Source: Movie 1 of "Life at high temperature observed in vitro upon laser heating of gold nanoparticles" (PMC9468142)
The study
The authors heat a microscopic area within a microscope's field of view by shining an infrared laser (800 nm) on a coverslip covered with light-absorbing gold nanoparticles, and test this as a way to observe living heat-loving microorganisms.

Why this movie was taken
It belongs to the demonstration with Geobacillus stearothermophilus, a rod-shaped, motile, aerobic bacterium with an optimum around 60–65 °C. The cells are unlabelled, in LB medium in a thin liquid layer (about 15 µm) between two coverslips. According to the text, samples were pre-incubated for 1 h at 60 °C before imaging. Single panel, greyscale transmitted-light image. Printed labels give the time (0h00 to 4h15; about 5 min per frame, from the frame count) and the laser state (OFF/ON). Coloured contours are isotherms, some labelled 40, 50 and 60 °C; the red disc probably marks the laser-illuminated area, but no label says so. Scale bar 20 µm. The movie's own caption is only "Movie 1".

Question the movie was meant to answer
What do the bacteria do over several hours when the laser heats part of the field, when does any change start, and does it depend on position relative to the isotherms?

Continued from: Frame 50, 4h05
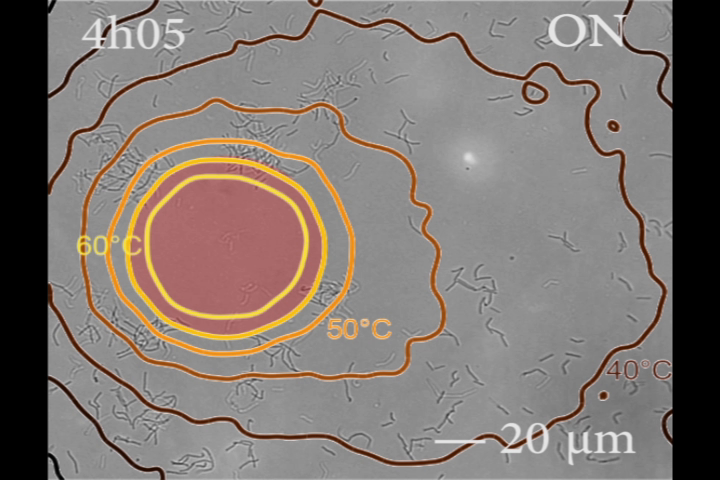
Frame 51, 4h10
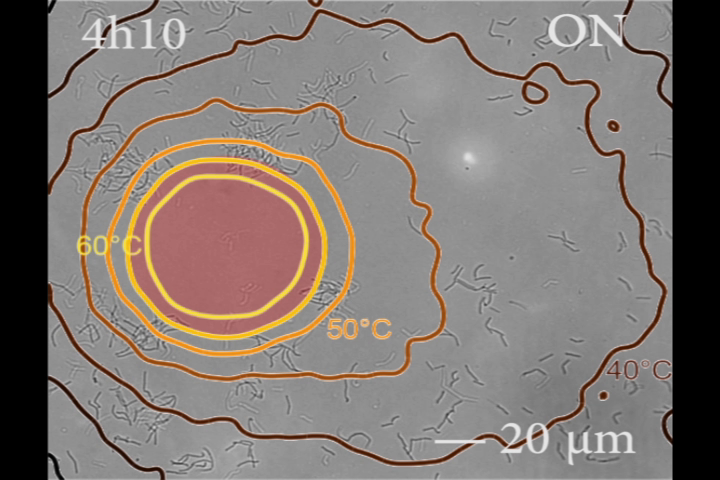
The cells at 40–45 °C on the far side are still rearranging by swinging at joints, with no sign of fast growth. A faint, out-of-focus chain of about 20 µm changes from a simple bend into a stepped shape, and its far arm now reaches a neighbouring branched chain. Its total length stays about the same, so its segments have pivoted rather than elongated. In the branched group just outside the 45 °C contour, a sharp zigzag is replaced by two short, parallel rods, probably sisters separating at an old septum, although an exchange of cells could look the same. A rod at the other end of that group also swings or is replaced.

Loose cells continue to trade places: a curved rod appears in open liquid at full length, while a short one near the 40 °C contour is gone.

The 45–55 °C colonies keep their form, as expected over five minutes. Inside 60 °C, the central cluster persists, but the faint lower group seems to lose an arm, probably by detachment or defocus.

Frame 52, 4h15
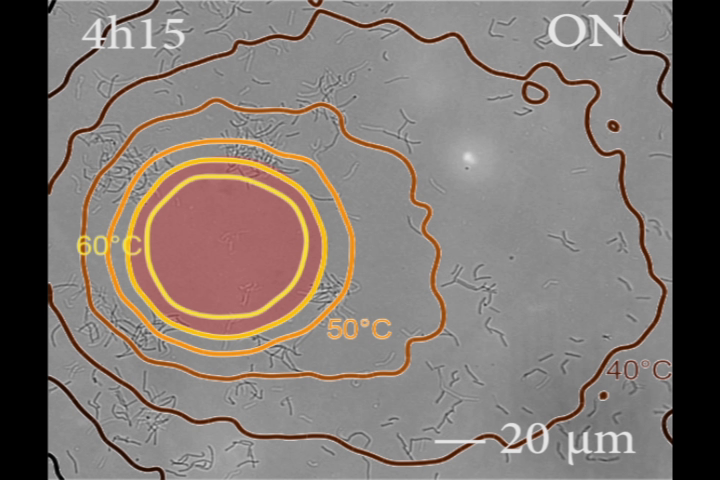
The cells at 40–45 °C on the far side end the movie much as before, with loose cells arriving but no visible growth in these five minutes. A rod joins the V-shaped group near the 40 °C contour, and a compact dark cell or pair appears abruptly just inside that contour, so it too probably arrived. Just outside it, a straight rod becomes S-shaped or is replaced by another cell. The two short parallel rods outside 45 °C and the stepped faint chain keep their new poses, so those rearrangements were lasting rather than flicker.

The 45–55 °C colonies and central cluster hold their form. Overall, rod numbers rose clearly in the warm ring within about 80 minutes of heating, stalled in the cold, and rose again after reheating. The rod area ends about seven times its starting value at 50–55 °C and five times at 45–50 °C, against about 1.6 times on the far side at 40–45 °C. That favours local temperature controlling growth, although recruitment contributed. Inside 60 °C, rods also lengthened and divided during the first heating, yet few remain; dispersal, local overheating or low oxygen are possible causes.

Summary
*Geobacillus stearothermophilus* makes wall, divides and separates at rates set by its enzymes, so each cell should respond to its own local temperature. At 0h00, sparse rods and kinked chains lay unheated. Heating first caused bending and rearrangement (0h05–0h10), probably through weak or partly cut septa. A rod just inside the 60 °C contour then lengthened in place from about 7 µm to 10 µm by 0h45 and separated into two at 0h50, but its daughters soon left. At roughly 45–55 °C, growth was suggested by 0h35 and clear by 1h20; there the daughters stayed together and built tangled microcolonies. With the laser off (1h55–2h20), colonies kept their form and the 50–55 °C rod area changed by only a few per cent. After reheating (2h25), growth appeared to resume by 2h55 and was clear by 3h35, while the hot centre thinned. On the far side at 40–45 °C, attached chains lengthened only slightly and loose cells exchanged partners. By 4h15, dense colonies surrounded a sparsely populated centre.

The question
The movie answers partly. Heated bacteria elongate, divide and form microcolonies. Rearrangement starts within 5–10 minutes, the first measurable elongation, near 60 °C, falls between 0h15 and 0h35, and colony growth is clear by 1h20. Position matters: from 0h05 to 4h15 the rod area rises about sevenfold at 50–55 °C and fivefold at 45–50 °C, but only 1.6-fold on the far side at 40–45 °C. There, attached chains lengthened by about 13% in the first 1h45. No sharp threshold is visible, which fits a genus reported to grow from about 37 °C [PMC5073258]. The isotherm is not the whole story either, because the side of the 40–45 °C band nearest the spot gains more than fourfold; a steeper gradient, spreading colonies or recruitment may explain that. The pause at 1h55–2h20 and the regrowth by 3h35 support reversible temperature control, but the cold pause was short. Recruitment, focus changes and shading prevent reliable population growth rates, especially inside 60 °C.

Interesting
1. Cells inside 60 °C grew and divided at first, but the centre lost most of its visible rods after reheating, although this species' optimum is 60–65 °C. In the same study's Movie 3, dense colonies form inside the 60 °C contour, so that temperature alone need not prevent them. Daughters may detach, swim away or leave the focal plane, or oxygen or overheating may limit them. The thinning is fairly certain; its cause is not. Video-rate tracking, focal stacks, viability and oxygen dyes, and different laser powers would separate these.

2. Sisters stay joined, then fold sharply at fixed points, including in cooler cells. Septum cleavage may therefore continue where net growth is slow. The folding is clear; the mechanism is a guess, since sudden snapping is known from actinobacteria while the Bacillus relatives examined separate gradually [PMC4999543]. Membrane and new-wall labels, plus hydrolase inhibition or mutants, could test it.

3. Loose cells and whole chains arrive and leave within five minutes at 40–45 °C, some staying attached. The warm ring may seed cooler regions, so crowding could overstate local growth. Exchange is very likely; its source and the role of swimming are unknown. Photoconvertible labelling, non-motile mutants and tracer beads would help.

